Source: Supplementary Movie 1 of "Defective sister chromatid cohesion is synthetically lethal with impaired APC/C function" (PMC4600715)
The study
The authors work on human cells and ask how the strength of sister chromatid cohesion and the activity of the APC/C, a ubiquitin ligase that acts in mitosis, affect how cells go through mitosis. They use siRNAs to lower cohesion factors such as ESCO2, the APC/C subunit APC3, or both.

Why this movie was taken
It is one example from time-lapse imaging of RPE1 cells (human retinal pigment epithelial cells) expressing GFP-H2B, a histone tag that labels chromatin, shown here in greyscale. Imaging began two days after siRNA transfection, with one image every 3 min. Which siRNA this cell received is not stated with the movie; a matching still example in the paper is from ESCO2 siRNA, but it is unsure whether it is the same cell. Single panel, fluorescence only; a DIC movie accompanies it. The printed clock runs from 00:00 to 00:45, read as hours:minutes, which fits 16 frames at 3 min. No scale bar is visible.

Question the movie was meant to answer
How do the shape, arrangement and position of the labelled chromatin change over the recording, and when?

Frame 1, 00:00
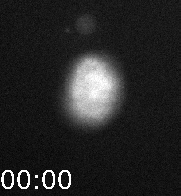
The chromatin of this human RPE1 cell still fills one smooth-edged oval nucleus, so the cell is probably in late G2 or prophase, with its nuclear envelope intact. GFP-H2B sits in nucleosomes and so reports where the DNA is and how tightly it is packed. Its signal is mottled and densest near the centre, with no separate chromosome arms; condensation may have begun, but the blurred edge of a thick nucleus could hide fine threads.

Normally, cohesin holds sister chromatids together from S phase, and ESCO2 helps stabilise that hold by acetylating cohesin's SMC3 subunit. After envelope breakdown, spindle microtubules capture kinetochores and cohesion resists their pull, letting sisters biorient at the metaphase plate. Unattached kinetochores restrain APC/C; once all are attached, APC/C marks securin and cyclin B for destruction, which frees separase to cut cohesin and lets the cell exit mitosis. The experiment asks what happens when cohesion, APC/C activity or both are weakened: sisters that part too early should disturb alignment and keep the checkpoint active, while low APC/C should delay anaphase. This cell's siRNA is not given.

The faint round body near the nucleus is more likely a chromatin-containing fragment of a dead cell than a micronucleus: in the companion DIC movie it is a sharply bounded, refractile sphere near the cell's margin.

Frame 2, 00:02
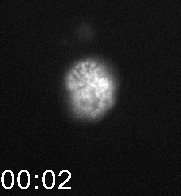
The cell has committed to mitosis: its chromatin is condensing into separate chromosomes, so this is late prophase, or the first minutes after envelope breakdown. The even GFP-H2B signal has resolved into short, bright rods and clumps with darker gaps between them, clearest at the end nearest the faint round body. Sharper focus may exaggerate the change over one interval. In other human cells, CDK1-driven condensin II compacts chromosomes inside the nucleus, and condensin I joins once the envelope opens.

The chromosomes still share a compact, rounded outline, somewhat smaller than before, with none scattered outside it and no plate forming. That fits an envelope that is still intact or only just dismantled, but H2B does not mark the envelope. Sister chromatids cannot be told apart here, so the frame does not yet test cohesion.

The faint body lies slightly closer to the chromosomes. Its apparent dimming says little about its chromatin, because each frame seems to be scaled to its brightest point. The companion DIC movie shows the cell still elongated, so the cell has not yet rounded up.

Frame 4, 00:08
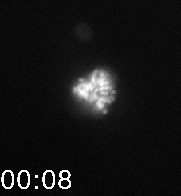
The cell has entered prometaphase: its envelope has probably broken down, letting the chromosomes be gathered and the spindle begin to rearrange them. At 00:05 condensed chromosomes, separated by wider gaps, still lay around the edge of a roughly oval outline. By 00:08 that outline is gone, and the chromosomes have drawn into a lobed cluster covering about a third less area, with stubby arms projecting from it. Breakdown therefore most likely fell near or after 00:05, which favours an intact envelope at 00:02.

Condensation alone would not explain this fast change. In RPE1 cells, an actomyosin network around the nucleus contracts after breakdown (PMC13258745); in U2OS cells this shrinks the volume that chromosomes occupy, largely without help from microtubules (PMC6634967). That probably acts here, and dynein at kinetochores may add to it. The notch between lobes could mark a forming spindle pole, but tubulin is unlabelled.

No plate has formed, which is normal this early. Sisters remain unresolved, so cohesion is still untested. Haze beside the cluster suggests more chromosomes out of focus. In the companion DIC movie the narrowing cell has left the faint body straddling its margin, so it probably lies outside the cell.

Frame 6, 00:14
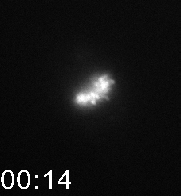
The spindle is gathering the chromosomes toward its equator, so the cell is passing from prometaphase to early metaphase. At 00:11 the chromosomes spread around a darker hollow with arms pointing outward; by 00:14 they have packed into a thick, bent band. In other RPE1 work, chromosomes first form a ring around the young spindle, which brings kinetochores close to dense microtubules and speeds capture. The hollow fits that, though spindle microtubules are unlabelled.

Kinetochore motors such as CENP-E, chromokinesins pushing on arms, and biorientation could all drive this congression. The spindle may also have turned, bringing a tilted plate closer to edge-on, so the band need not reflect congression alone.

The plate is still immature: it is kinked, and short arms project from one side. No chromosome is clearly stranded away from it, which suggests that enough sisters remain joined to align, but single chromatids could hide inside the band. Anaphase has not begun. The faint round body has almost vanished, probably out of focus.

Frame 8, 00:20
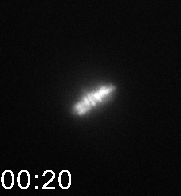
The cell has reached metaphase: its chromosomes now form one straight, compact plate, about 12–15 minutes after probable envelope breakdown, an ordinary pace for RPE1 cells. The kink had largely straightened by 00:17, though arms still stuck out at both ends and along both sides; by 00:20 most have been drawn in and no chromosome is visible off the plate. Short bars across its width are probably arms or chromosomes lying along the spindle axis.

Such order suggests that most sister kinetochores are now held by opposite poles, with cohesin resisting the pull while microtubule dynamics and chromokinesins centre the chromosomes. So this cell keeps enough cohesion to build a plate, whatever its siRNA; whether that cohesion withstands sustained tension is not yet tested. No gap splits the plate, so anaphase is not visible. Checkpoint silencing and APC/C activation may be under way, but H2B cannot report either, and alignment alone does not prove that every kinetochore is correctly attached.

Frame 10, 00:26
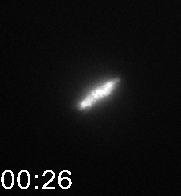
The cell is holding metaphase and tightening its plate, so sister cohesion appears to be withstanding spindle tension so far. The chromosomes were already packed into a narrower band by 00:23, and by 00:26 they still form one unbroken plate, about 15% thinner than at 00:20, with fewer separate bars across it and none visibly off it. Chromosomes settling closer to the equator as their attachments mature could explain the thinning, as could a spindle turned slightly more edge-on. The faint tapered tip at one end is probably a peripheral arm.

If cohesion were failing widely, single chromatids, no longer held between opposing poles, should start to drift off the plate, as happens in the study's example of chromosome scattering; none is seen after at least six minutes of alignment. A few split pairs could still hide within it.

At about 18–21 minutes after probable envelope breakdown, the cell is still within the usual range for RPE1 anaphase onset, so this wait does not yet indicate checkpoint delay or weak APC/C. No gap between sisters shows that separase has acted.

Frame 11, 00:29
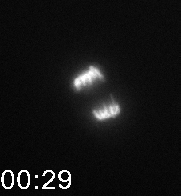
The cell has entered anaphase: between 00:26 and 00:29 the single plate split into two chromatid sets, now well apart with a clear gap between them. So abrupt and collective a split suggests that APC/C has triggered securin and cyclin B destruction, freeing separase to cut the remaining cohesin on nearly all sisters. Shortening kinetochore fibres and spindle elongation could both pull the sets apart, but H2B cannot show their shares. The companion DIC movie shows only a shallow dent in the cell's equator, so cleavage has barely begun.

Arms trail toward the equator from both sets, as expected when centromeres lead and arms drag behind. No whole chromatid lags in the gap. One thin thread reaches from one set toward the other without visibly joining it; it may be a long arm, or sister DNA still disentangling.

Onset about 18–24 minutes after probable envelope breakdown is ordinary for RPE1, arguing against a long checkpoint delay or severe APC/C loss here. Cohesion held well enough until then, though mild weakening would be invisible.

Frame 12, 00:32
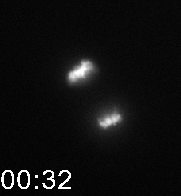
The cell is in late anaphase and is already cleaving between its two chromatid sets, whose centre-to-centre distance has grown by about 45% in 3 minutes. The companion DIC movie shows that the shallow equatorial dent of 00:29 has become a deep furrow, leaving two rounded lobes with one set in each. In animal cells, signals from the anaphase spindle activate RhoA at the equator, and the resulting actomyosin ring pinches the cell in two. The sets gained less distance than in the interval when the plate split, so the fast phase is probably ending. Spindle elongation probably contributes more now, but without labelled poles it cannot be separated from kinetochore-fibre shortening.

Each set has drawn into a shorter bar with its trailing arms pulled in, which helps clear the furrow. This need not mean tighter packing: in RPE1 cells chromosome volume rises in late anaphase, and chromatids freed from their sisters appear to recoil, shortening and thickening (PMC11346515). Softer focus may also hide fine arms.

The thread has shrunk to a faint stub on its own set, favouring a long trailing arm over tangled DNA. No bridge or lagging chromatid is visible, so sister separation appears complete. The dimmer set is probably out of focus or tilted, because its share of the total signal, blur included, is unchanged since 00:29; loss of a single chromosome cannot be excluded.

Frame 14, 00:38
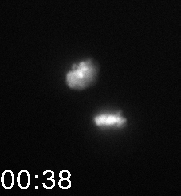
The cell has stopped pulling its sister chromatids apart and is probably passing into telophase. The centre-to-centre distance between the two sets held steady to 00:35 and is about 5% shorter by 00:38, so most of the separation was finished within about six minutes of the split. The companion DIC movie shows two rounded daughters joined only by a narrow contact, so furrowing has essentially finished. In other human cells, falling CDK1 activity lets PP1 and PP2A-B55 dephosphorylate mitotic proteins, and BAF then helps an envelope form around each compact chromatin mass.

One set has broadened, mainly after 00:35, from a bar into a dimmer, rounder mass that is still somewhat oval. That may be early decondensation, but a disc-shaped set turning face-on would look the same. The other set remains a dense bar, though longer, brighter and rotated, so tilt probably explains much of the difference; the two daughters may be turning independently now that the furrow has separated them.

The formerly dim set's recovery supports a focus or tilt effect rather than substantial chromosome loss. Its short stub persists without reaching its sister, and no bridge, laggard or micronucleus is visible.

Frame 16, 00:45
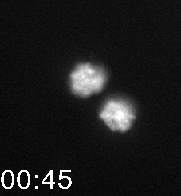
The cell is finishing mitosis: its two chromatid sets are probably becoming daughter nuclei in telophase, 16–19 minutes after anaphase onset. The bar-shaped set broadened by 00:42 and is round by 00:45, roughly doubling in thickness while its length grew by only about 9%, so a disc turning face-on explains most of its change. Its sister, still oval at 00:38, also rounded and covers about 60% more area. Turning a flat disc cannot lengthen its longest axis, so the modest growth of that axis in both sets (about 9% and 14%) is the better hint of early decondensation, though blur could add to it. In RPE1 cells, chromosome volume rises sharply once envelope begins to coat the chromatin (PMC11346515); Aurora B removal, envelope sealing and renewed nuclear import are thought to let it expand. Both masses remain lumpy, so decondensation is incomplete.

The sets also move closer, their visible spacing falling by about 14% since 00:38. In the companion DIC movie the rounded daughters flatten and spread over the same minutes while staying in contact, so respreading after cleavage probably contributes, though tilt of the division axis would also shorten the spacing.

The sets carry nearly equal shares of the signal, with no visible bridge or micronucleus. Overall, this cell aligned, separated and exited mitosis without an obvious cohesion failure or delay; subtle missegregation, and its siRNA, remain unknown.

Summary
This RPE1 cell went through an orderly mitosis. Cohesin holds sister chromatids together against spindle pull so that they can attach to opposite poles. Once the checkpoint is satisfied, APC/C triggers securin and cyclin B destruction, and separase cuts cohesin. GFP-H2B shows only the chromatin, so these steps are inferred.

At 00:00 the chromatin filled an oval nucleus, and by 00:02 it was condensing into separate chromosomes. The envelope probably broke down around 00:05–00:08, when the chromosomes drew into a lobed cluster. They spread around a hollow at 00:11, formed a bent band at 00:14 and a straight plate by 00:20. The plate held through 00:26, so most sisters apparently stayed joined under tension. Anaphase began between 00:26 and 00:29, about 18–24 minutes after probable breakdown, and the sets stopped separating after about 00:32. The companion DIC movie, matched to this cell in clock and position, shows the cell narrowing and rounding into mitosis, a deep furrow by 00:32 and daughters flattening again by 00:45. By then the chromatin sets were rounded, lumpy and closer together, as daughter nuclei probably formed.

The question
The movie answers this clearly at 3-minute resolution. The chromatin changes from a smooth oval (00:00) to condensed chromosomes (00:02–00:05), a compact prometaphase cluster (00:08), a forming plate (00:11–00:17) and an aligned metaphase plate (00:20–00:26). It splits into two sets by 00:29, which move about 45% further apart by 00:32, stay about equally spaced to 00:35, then broaden and approach each other to 00:45.

The exact moments of envelope breakdown and anaphase onset are only bracketed. Single-view imaging cannot fully separate shape change from tilt. The DIC companion is titled a normal anaphase, and nothing here resembles the study's scattering example, in which chromatids leave the plate and stay scattered for about half an hour. With one cell of unstated siRNA, the movie cannot show how cohesion or APC/C activity alters mitosis.

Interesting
The faint round body beside the nucleus stayed visible to 00:11 and was lost by 00:17. In DIC it is a refractile sphere left straddling the cell's margin as the cell narrowed, and it blurs as the fluorescence fades. So it is probably a dead-cell fragment leaving focus rather than a micronucleus rejoining the chromosomes (moderate confidence). A confocal stack with a membrane marker would test this.

The daughter chromatin masses approached each other after 00:35, their spacing falling by about 18% by 00:45. The last part of this coincides with the daughters respreading in DIC, which probably contributes, as may spindle disassembly. The approach in projection is clear; its cause is uncertain because tilt could mimic it. Three-dimensional imaging with tubulin and membrane markers would separate these.

One set carried a thin thread at 00:29 that shortened to a stub by 00:32 and persisted to 00:38. It is probably a long trailing arm (moderate confidence), but sister DNA still disentangling, as after incomplete topoisomerase II action, is possible. In RPE1 cells, chromatids appear stretched by lingering telomere links and recoil on release (PMC11346515), which would fit the rapid shortening. Faster imaging, staining fixed anaphase cells for PICH, and mild topoisomerase II inhibition would help distinguish them.

